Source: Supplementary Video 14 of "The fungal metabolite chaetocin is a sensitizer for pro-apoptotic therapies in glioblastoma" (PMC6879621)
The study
The authors treat cultured human glioblastoma cell lines with chaetocin, a fungal metabolite known as an unselective histone methyltransferase inhibitor, alone or together with agents that trigger apoptosis (TRAIL, FasL, BH3 mimetics), and follow cell viability and death.

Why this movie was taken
It is the chaetocin-only condition of a four-movie set (control, chaetocin, WEHI-539, both together; WEHI-539 is a BclXL inhibitor). U87MG cells in a 6-well plate received 100 nM chaetocin, without WEHI-539. Single panel, greyscale transmitted light, no fluorescent marker or stain. Olympus Xcellence Pro inverted microscope, 10x air objective, 37 °C, 5% CO2. Imaging began right after drug addition, one frame every 5 min for 24 h (288 frames). No clock or scale bar is visible in the frames supplied; the pixel size is not given.

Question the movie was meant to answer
How do the shape, behaviour and survival of U87MG cells change, if at all, over 24 h in chaetocin alone, for comparison with the other three conditions?

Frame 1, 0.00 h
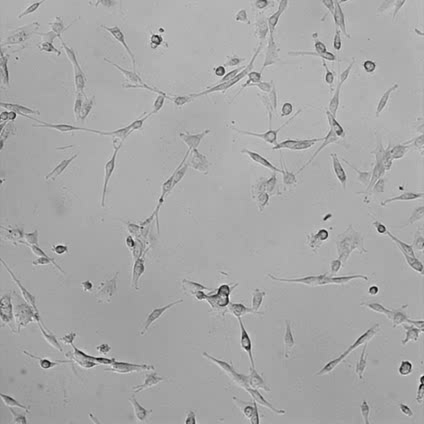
U87MG cells are human glioblastoma cells that crawl as elongated, mesenchymal-like single cells. Actin-driven protrusion at the tips, adhesion to the plastic and actomyosin contraction of the rear move them, while microtubules support their long processes. Most cells here are attached spindles or bipolar and tripolar forms, many joined end to end in chains and small clusters with open plastic between them, as U87MG typically grows when subconfluent. A few flatter cells spread ragged lamellae, which suggests active edges, though one frame cannot show movement. Scattered round, refractile cells could be mitotic, loosely attached or dying; only their later division, respreading or fragmentation will tell. A few small, dark, irregular bodies are probably remnants of cells that died earlier.

Chaetocin was added just before this frame, so this is effectively the untreated baseline, and any death already present cannot be credited to it. The drug inhibits histone methyltransferases unselectively and, in other work, also raises oxidative stress. Effects through altered transcription should take hours. With BclXL uninhibited, these cells keep a main guard against mitochondrial outer-membrane permeabilisation, so the test is whether chaetocin alone overcomes it, seen as shrinkage, blebbing and detachment, or whether the cells keep migrating and dividing.

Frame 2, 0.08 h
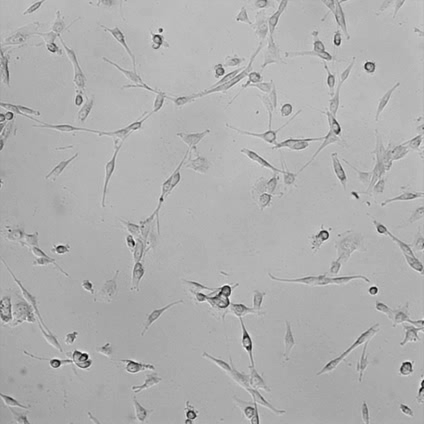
The cells are pulling on one another and remodelling their attachments. The clearest case is the chain at lower left, which has come apart within 5 min: the middle cells have collapsed into a compact rounded cluster against the round bipolar cell, while the cell at the far end has shortened around its nucleus and kept a thin, beaded trailing process. That speed fits release of actomyosin tension once a cell contact or adhesion gave way, and the beads look like retraction fibres rather than apoptotic fragments.

Elsewhere a spindle cell at upper left and one at the bottom edge have rounded up; mitotic entry, detachment and early death remain possible. In contrast, the small knobbly cell above the broken chain is now flatter and angular, so at least one rounded cell was probably viable and respreading.

Most other cells keep their shapes. Five minutes is too early for a transcriptional effect of chaetocin; ordinary motility or recovery from handling is likelier.

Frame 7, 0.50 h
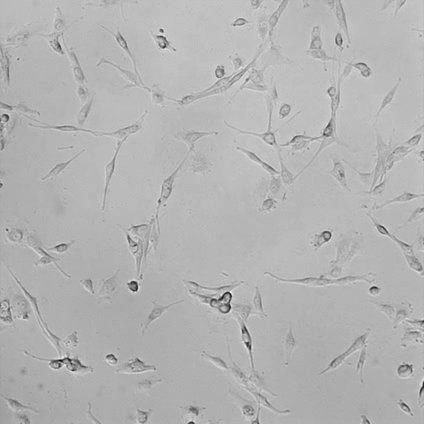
The cells are still cycling between contraction and respreading, and most rounding seen so far is proving reversible. The collapsed cluster at lower left has flattened into a spread group, the rounded cell at the bottom edge has put out a thin, fringed skirt, and several small compact cells nearby have become spindle-shaped or angular. These cells can still polymerise actin and build new adhesions, so for most of them contraction fits better than early apoptosis, and for the bottom-edge cell mitosis is now less likely.

Rounding also continues. The lowest cell of the left-central cluster pulled in its body, lost its link to its neighbours by about 0.25 h and has stayed compact, with small surface blebs at first; a small flat cell at lower left shrank into a sphere. Mitotic entry, retraction or death all remain possible for both. Higher up, a bridge in the long chain has parted, probably under tension.

I see no widespread killing, and chaetocin's transcriptional effects would be expected later.

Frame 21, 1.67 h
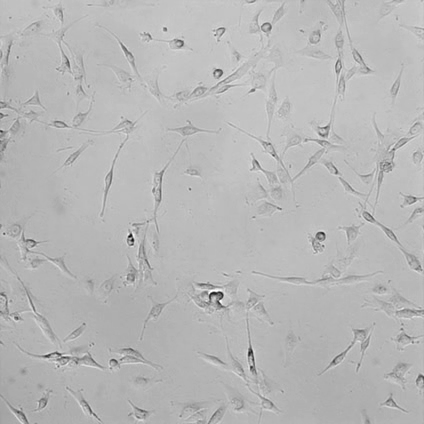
The cells are still attaching, spreading and migrating, so chaetocin has not visibly disabled the cytoskeleton by 1.67 h. The compact cell below the left-central cluster stayed spherical until about 0.9 h, then elongated, extended a process toward its neighbours and flattened, without visible division or fragmentation. Its earlier blebs therefore fit cortical contraction with weakened adhesion better than apoptosis. Two round cells toward the lower right also flattened, and an upper-left cell moved its body away from a thin trailing process, as in rear-limited migration.

Contraction continues in others. The cell on the left flank of that cluster narrowed gradually, then collapsed into a dark, compact body between 1.51 and 1.67 h, probably as its last long attachment gave way. The small sphere at lower left threw out changing lobes from about 0.7 to 1.25 h, then became rounder beside a spread neighbour. Both could recover or die. The central rounded clump persists, but I see no general loss of cells.

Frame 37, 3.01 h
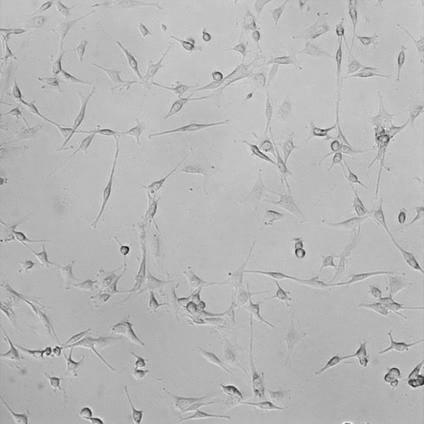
The cells keep rounding and respreading at 3 h, so adhesion and actin assembly still work in most of them. Below the central-right group, one flat cell withdrew its edge by about 1.92 h, became a sphere by 2.09 h, stayed round until about 2.68 h, then flattened again by 2.84 h. I see one cell emerge, without blebs or two clear daughters, so reversible contraction fits better than apoptosis or completed mitosis.

The central rounded clump also loosened after 2.09 h, as some members spread into a flatter, linked group. The compact body that collapsed on the left flank remains round but has extended thin processes, which makes early death less likely.

Contraction also draws neighbours together. At lower left, the small sphere spread by 1.84 h, while the flat cell next to it rounded up by 2.01 h; the two then made contact, and between 2.51 and 2.59 h the spread one retracted onto the round one. The two touching bodies there now are therefore separate cells, not daughters. A lobed group at lower right is newly rounded. I see no clear loss of cells attributable to chaetocin.

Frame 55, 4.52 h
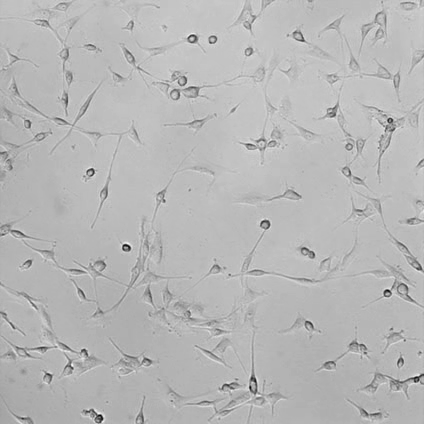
The U87MG cells still assemble actin and adhesions at 4.5 h, switching between contracted and spread states within 15–30 min. The lobed group at lower right opened from about 3.5 h into a linked, spread chain, so it was contracting rather than fragmenting. The central clump has also flattened almost completely. Above the long horizontal chain, a flat cell rounded by 3.76 h, appeared spread at 4.01 h and was probably the sphere resting on a neighbour's long process by 4.26 h. Such quick reversals suggest unstable adhesion against actomyosin tension, and argue against apoptosis or mitosis.

The compact cell on the left flank has lost its thin processes and stayed round for nearly 3 h, unusually long for normal mitosis; lasting loss of adhesion, mitotic arrest and death are all open. A spindle below the left chain rounded after 4.26 h with lobes on one side, and two spheres at the bottom left became knobbly; contraction or blebbing death could explain either. Other cells rounded in the upper centre, but I see no widespread death.

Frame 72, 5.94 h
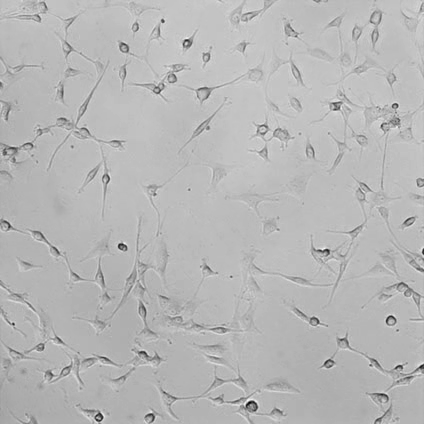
The U87MG cells are still contracting and rebuilding their adhesions, and one has probably divided. At the right of the long chain, a large round cell kept a smooth outline until 5.27 h, turned lobed at 5.35 h and was two smooth, paired bodies by 5.52 h. Blebbing at the cell poles is known to accompany cytokinesis in other cells [PMC8654997], so the lobed stage fits mitotic exit better than death. The sphere above the chain has spread by 5.94 h, so repeated contraction is likelier there than death.

The lobed cell below the left chain is a spindle again, and one of the two knobbly spheres at bottom left seems to have spread, so their earlier lobes probably reflected contraction. A bottom-edge cell lost its long process between 5.44 and 5.69 h and became a sphere; a lower-right cell rounded more gradually. Either could be entering mitosis.

The left-flank cell has now been compact for over 4 h, too long for ordinary mitosis, so loss of adhesion, arrest or death remain possible. In the upper-right cluster, knobbly bodies could be blebbing or contracted cells, but most cells remain attached.

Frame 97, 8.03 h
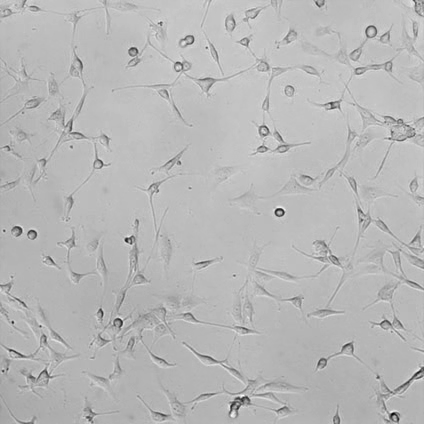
U87MG cells are dividing at bottom centre, and their cortex blebs violently as they do so. The large round cell among the spindles stayed smooth until about 7.28 h, then broke into two ragged halves at 7.44–7.53 h. A second round cell, which had moved in just below it, became two bodies by 7.28 h, and one of those makes the pale body in the group. Two ragged halves fit cytokinesis with cortical blebbing better than death, although the lobes have not yet separated cleanly.

The left-flank cell is alive: it put out short pointed processes at 6.4–7.3 h and now lies against the process of a neighbouring spindle, so six hours of rounding was lost adhesion rather than death.

Other rounding is reversible. The lower-right sphere opened into a spindle by 7.02 h as a single cell, making completed mitosis unlikely, and the cells to its left also elongated. A cell in the upper centre rounded fully by 6.61 h, and a second, paler body has shown beside it, on and off, since 6.77 h; division or an overlapping neighbour could explain it. At the left edge, two neighbouring chain cells each retracted into a sphere by 6.61 h and have not respread, so they are not daughters. Most cells remain attached.

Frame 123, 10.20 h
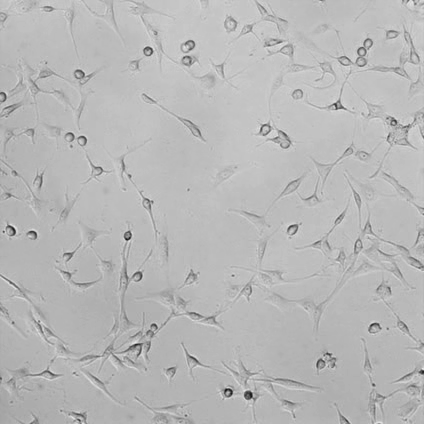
U87MG cells are still entering and completing division at 10.2 h, so chaetocin has not stopped the cell cycle in all of them. In the lower-left cluster, a sphere seen until 9.28 h was a small touching pair by 9.37 h. The large sphere at upper right furrowed at 9.62–9.70 h and gave two smooth daughters by 9.87 h; the third body beneath them was a tethered neighbour already there before the division, so this was two-way. At lower right, a smooth round cell beside a similar tethered neighbour split by 10.03 h and blebbed at 10.12–10.20 h, which again fits cytokinesis better than death.

Not every pair is a division: further up the left side, two linked chain cells shortened into neighbouring spheres between 9.5 and 10.03 h. The upper-centre pair has not respread for over 2 h, so re-adhesion may be slow. At bottom centre, only two separate dark bodies stand out; overlapping daughters or cleavage that failed could explain the low number.

The left-flank cell stretched along the adjacent spindle's process at about 9 h before rounding at its tip, confirming that it is alive. A spindle near the cluster rounded and became angular again within about an hour, and most cells remain attached.

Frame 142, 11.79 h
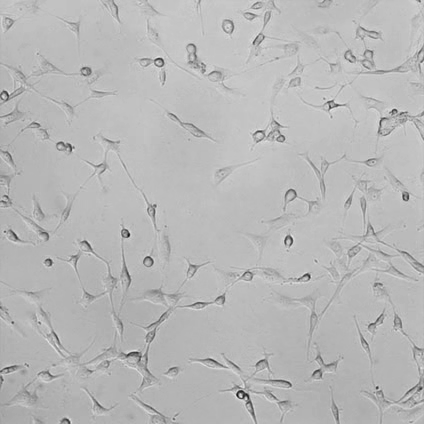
Several rounded U87MG cells are finishing division and respreading, so they retain working adhesion and actin machinery nearly 12 h into chaetocin. At lower right, a smooth round cell turned ragged at 10.2–10.4 h and gave two attached cells by 11.12–11.37 h; this fits the cortical blebbing that can accompany cytokinesis. The dividing cell lower down smoothed into two daughters beside their neighbour by 10.37 h, and members of this trio began to spread by 11.37 h. The upper-right daughters and their neighbour have also loosened and begun reattaching.

At bottom centre, the dark bodies came together about 10.5 h, and only one clearly round body remains beside attached spindles, which makes death there unlikely. By contrast, the lowest cell of the upper-centre column turned from a smooth sphere into a rough, knobbly mass between 11.29 and 11.54 h, while the two bodies above it stayed smooth. Blebbing death or a ragged mitotic exit could explain it.

Other cells have newly rounded, including one beside the long spindle at left-centre that lost most of its tail by 11.04 h and could be entering mitosis. I see no widespread killing.

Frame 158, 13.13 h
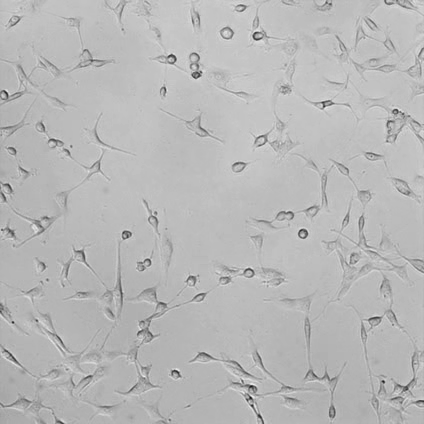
U87MG cells are still dividing at 13 h, so chaetocin has not blocked mitotic exit or cytokinesis in all of them. A smooth sphere at left-centre, round for about an hour and a half or more, turned lobed at 12.38 h and was two small bodies by 12.71 h; one daughter is now knobbly, as daughters can be while their cortex relaxes. At right-centre, a teardrop cell withdrew its tail, was nearly round by 12.04 h and became a smooth pair by 12.71 h. Its round neighbour opened into a spindle at 12.38 h and was round again by 12.54 h, so its rounding is reversible contraction rather than mitosis.

The upper-centre column has resolved into two smooth spheres above a dark, compact, granular body that has not smoothed for over an hour and a half. Blebbing death is therefore likelier for that lowest body than for its partners, which remain poorly spread.

At bottom centre, the last round cell lost its dark rim after 12.46 h and is flattening beside beaded spindles, as living, contracted cells would. A rounded upper-centre-right cell turned knobbly by 12.71 h and is now a granular rosette, from blebbing or early death. Conversely, the isolated far-left sphere has flattened. I see no widespread loss.

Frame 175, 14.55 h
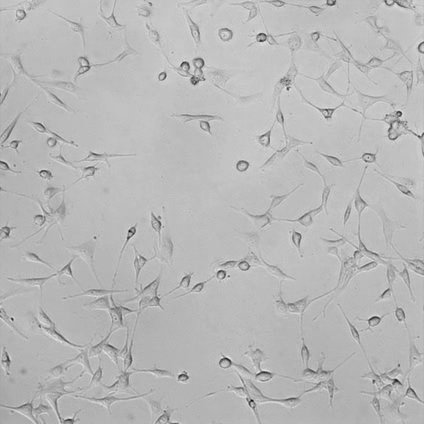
At 14.5 h, U87MG daughters are rebuilding adhesions after division, so chaetocin has not removed their ability to re-enter the spread, migratory state. The right-centre pair separated and elongated by about 13.9 h, and the small left-centre pair, including its knobbly member, began sending out processes after 14.05 h. The round cell near the right-centre pair reattached as one spindle without dividing, so it had lost adhesion. The left-flank cell, rounded at the tip of the long spindle since about 10 h, also elongated by 14.3 h.

Contraction still competes with spreading. A small lower-centre cell flattened from 13.38 h, then collapsed into a knobbly body by 14.38 h. A nearby spindle became a smooth sphere by 14.05 h, and the mid-field teardrop stayed round after 13.38 h; both could be in mitosis.

Death is now probable in two cells. The lowest upper-centre body has stayed dark and granular since about 13 h and is now loosening into fragments, and the upper-centre-right rosette has become a cluster of granules with one piece set apart. Neither shows a process or a smooth daughter. Such losses remain isolated.

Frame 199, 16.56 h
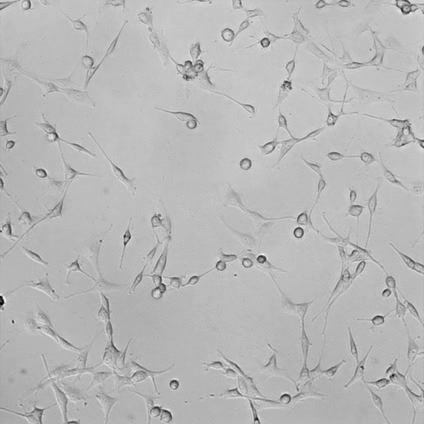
The U87MG cells are still dividing and contracting against weak adhesions at 16.5 h, and their network is loosening. At lower centre, the smooth sphere turned lobed at 15.05 h and became two small bodies by 15.22 h that now taper and attach, so it was in mitosis. The nearby knobbly body spread, rounded, elongated by 16.14 h and rounded again, which fits repeated contraction better than death. The left-centre daughters have parted into two spindles, and the left-flank cell, which lost its anchor by 14.89 h, has put out two long processes again.

The neighbouring chain lost its link to the lower-left network between 15.22 and 15.55 h. A cell recoiled into a sphere at the break, and a spread neighbour then retracted against it by 15.97 h; the two touching bodies there are therefore retracted cells, not daughters. Farther right, a cell pulled off its neighbour by about 14.9 h, then moved rounded to the chain by 15.89 h, probably drawn by tension; it is now dark and compact, its fate open.

The mid-field sphere has stayed round for over 3 h, making arrest or lost adhesion likelier. The upper-right cluster is now smoother and angular, weakening blebbing death there. The two granular bodies in the upper field have not recovered, and a dark clump has appeared at the left edge, so deaths look isolated, not widespread.

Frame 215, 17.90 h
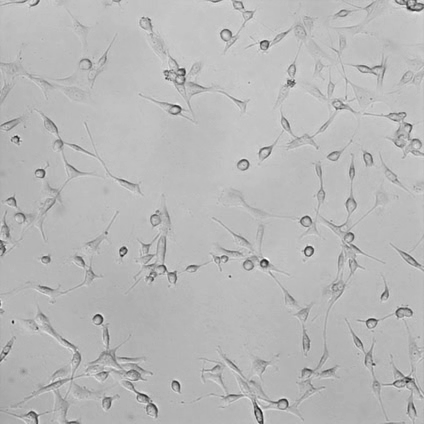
Contraction is outpacing adhesion in several U87MG cells at lower left, and links under tension are giving way. The cell that had rounded there by 16.56 h stayed a ball and only now sends out a short projection, so it may be reattaching. The column above the cluster parted from its neighbour by 17.14 h; its top cell recoiled into a smooth sphere and has stayed round since, from lost adhesion or mitotic entry. Below the cluster, one of two touching spheres burst into ragged lobes at 16.98 h and was smooth and partly attached by about 17.5 h, so such blebbing can reverse within half an hour.

The left-flank cell held its spindle shape until 17.64 h, then collapsed within about 15 min; since it has respread from this state before, retraction fits better than death. A sphere in the nearby central chain has just become knobbly, from blebbing or division, and a small round cell near the left edge is dark and lobed, with contraction or death possible.

The mid-field sphere has stayed round for over 4.5 h, too long for ordinary mitosis. The upper-centre-right granules have not respread after nearly 5 h, so that cell is probably dead. Elsewhere most cells remain spread, so adhesion is not generally lost.

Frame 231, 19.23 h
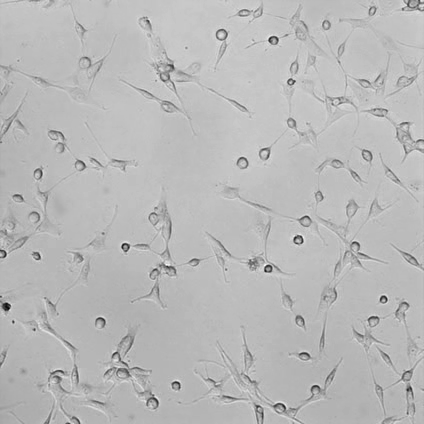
A U87MG cell in the central chain seems to be attempting mitotic exit with violent blebbing. Beside the small dark cell, a round cell kept its smooth outline until 18.98 h, narrowed at 19.07 h, split into two ragged parts at 19.15 h and is a dense rosette of lobes at 19.23 h. Apoptotic blebbing can be as fast, but splitting into two parts before the rosette points to cytokinesis with a strongly contracting cortex; without a DNA or caspase marker both remain open.

Elsewhere, contraction and spreading still compete. The knobbly sphere of the chain's left part spread by 18.56–18.82 h into a broad three-pointed cell, and the dark, lobed cell near the left edge elongated by 18.2–18.4 h, so neither was dying. The sphere right of the central chain spread by 18.15–18.56 h and rounded again by 18.82 h. In the lower-left column, a cell emerged from a knobbly group and became broadly attached by 18.82 h. Meanwhile the left chain broke up and two of its cells rounded. The mid-field sphere has stayed round nearly 6 h.

The dark clump low on the left edge, first seen by 16.56 h, remains. Deaths stay scattered, and without the control I cannot credit them to chaetocin.

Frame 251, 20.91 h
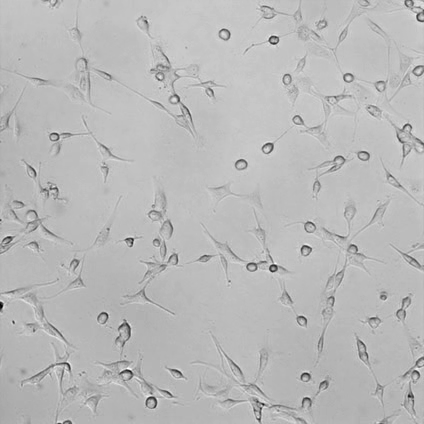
At least two U87MG cells appear to start cleavage and then fail to separate. The central-chain rosette resolved by 19.48 h into two smooth touching bodies, which stayed a pair until 20.49 h; by 20.66 h one larger smooth sphere had taken their place. An isolated lower-left cell, round since about 17.14 h, split into two lobes at 20.07 h, became a granular rosette at 20.15–20.40 h, was two-lobed again at 20.57–20.74 h and is now a single smooth oval. Two bodies becoming one fits a furrow that regressed, which would leave a binucleate cell, although nuclei cannot be seen. Daughters lying over one another, or blebs merging in a dying cell, are alternatives; reattachment would argue against death. A left-side sphere began blebbing by 20.57 h.

Other compact cells are viable: the left-flank cell turned knobbly, then put out processes, and a small round cell farther left has flattened. The knobbly cluster below the central-left column also spread.

At lower right, a dark sphere has just changed to a paler body with a dense core, from early flattening or membrane failure. The mid-field sphere has stayed round about 7.5 h. Most cells remain attached.

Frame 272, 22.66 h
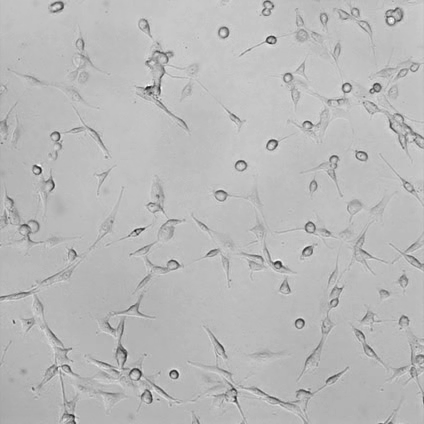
The cells that blebbed and rejoined are reattaching, so they survived. The isolated lower-left cell, once a granular rosette, put out processes by 21.16–21.24 h and flattened as one cell. The central-chain sphere also tapered and sent out a process by 22.49 h. The left-side cell that began blebbing by 20.57 h stayed ragged until about 21.66 h and was tapered and attached by 21.99 h. Actomyosin contraction that tears blebs from the cortex, around a division that may have failed, then relaxation as adhesions reform, fits these better than apoptosis.

Contraction still draws cells together: beside the isolated cell, two touching cells pulled into one dark, lobed ball at 21.16–21.49 h, then one emerged as a thin spindle by 22.08 h while the other stayed a dark, tapered drop, both attached. The dark lower-right sphere has flattened into a small angular cell. A lower-left spindle became a sphere by 21.74 h.

Death is probable in one cell and possible in another. A round cell on the upper-central spindle turned rough by 21.49 h and into dark granules by 21.74 h, which now stick to its neighbours. An upper-right cell has been rough, then dark and lobed, since 21.32 h. The mid-field sphere has been round over 9 h. Most cells remain attached.

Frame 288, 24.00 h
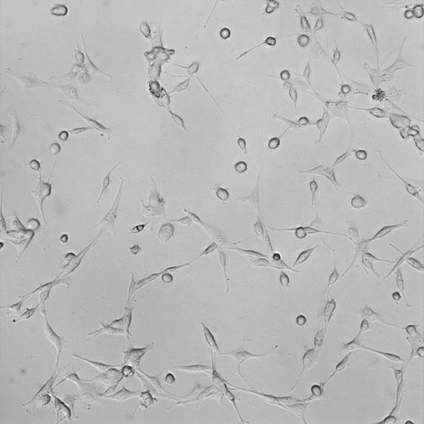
At 24 h, most U87MG cells are still attached and cycling between contraction and spreading, so 100 nM chaetocin alone has not caused visible mass death. Intact BclXL may be holding the mitochondrial death threshold, though this movie alone cannot show that.

The strongest candidate for death is the dark, lobed upper-right cell: it has become a cluster of dark granules after about 2.5 h without recovery, which fits apoptotic fragmentation. The dark granules that formed in the upper centre at 21.74 h have not recovered either; they lie against the rounded lowest cell of the column there, so its knobbly look may belong at least partly to that remnant.

Another cell has begun blebbing as if dividing: a round cell at lower left became two-lobed at 23.58–23.75 h and is a rosette by 23.83–24.00 h. Its fate is open, since similar rosettes recovered.

Tension still breaks links. A lower-left chain parted between 23.58 and 23.75 h. The left-flank cell, a spindle again since about 21.2 h, has shortened, and a neighbour collapsed into a knobbly body. A right-centre cell rounded and elongated again within an hour.

The mid-field sphere has stayed round for over 10 h, suggesting arrest or failed adhesion. Whether such rounding exceeds normal requires the control.

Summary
U87MG cells move by balancing actin-driven protrusion and adhesion against actomyosin contraction, and that balance kept tipping both ways. From the first minutes, chains under tension broke and cells collapsed. Many respread, as the lower-left cluster did by 0.5 h and the central clump did by 4.5 h. Probable divisions ran from 5.4 h to at least 15.22 h, often with violent cortical blebbing, and some daughters clearly reattached (11.1–14.5 h), so chaetocin did not stop mitotic exit, cytokinesis or adhesion in all cells. Later, contraction gained ground: compact round bodies rose from roughly 33 per field at 3–5 h to about 50 at 18–23 h, and one mid-field cell stayed round for over 10 h. At 19–21 h two blebbing cells became two-lobed or paired, then single again, and both reattached by 22.5 h. Probable deaths stayed scattered, mainly four cells in the upper field that turned into dark granules (from about 11.5, 13.1, 21.3 and 21.5 h). Most cells were still attached at the end, in a rearranged network.

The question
The movie answers this partly. In 100 nM chaetocin, most U87MG cells survive to 24 h, remain attached and keep changing shape, with only isolated probable deaths (compare 0.00, 11.79 and 24.00 h). Rounding becomes more common late, although many individual cells recover. In the companion control field the same kind of count fell, from about 41 at 3–5 h to about 25 at 18–23 h, so late rounding may be a chaetocin effect; but the control is less sharply focused and there is one field of each. In the companion chaetocin plus WEHI-539 movie, granular remnants gather into many clumps and few spread cells are left by 24 h, which supports BclXL protecting chaetocin-treated cells; this movie alone cannot show it, and the WEHI-539-only condition must be compared too. Without a death marker, rounded cells cannot be scored reliably as live or dead.

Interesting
First, some divisions may fail. The central-chain cell split into two bodies by 19.48 h, and a single larger sphere replaced them by 20.66 h and later spread. The isolated lower-left cell was two-lobed at 20.07 and 20.74 h, a single oval by 20.91 h and attached by 21.24 h. Furrow regression would explain both, leaving binucleate cells; overlapping daughters could mimic it. Polar blebbing is normal in cytokinesis elsewhere [PMC8654997], and chaetocin causes G2/M arrest in gastric and colorectal cancer cells [PMC6813365, PMC8578663]. I am fairly sure of the recovery, less sure of the failure. Histone-GFP and membrane markers, in treated and control cells, would test it.

Second, some cells stay round for hours without dividing or fragmenting, most clearly the mid-field sphere, and round cells accumulate. This could be mitotic arrest, adhesion loss or slow death. I am confident of the persistence but unsure of its meaning. Phospho-histone H3, a viability dye and focus-matched control fields would separate these.

Third, long rounding is not death. The left-flank cell collapsed at 1.67 h and stayed dark and compact for about 7 h, yet it stretched along a neighbour at 9 h, was a spindle at 14.5, 16.5 and 22.7 h, and collapsed in between. I am fairly confident that it is one cell. Its repeated loss of hold points to weak adhesion; integrin or focal-adhesion reporters, with ROCK inhibition, would test this.

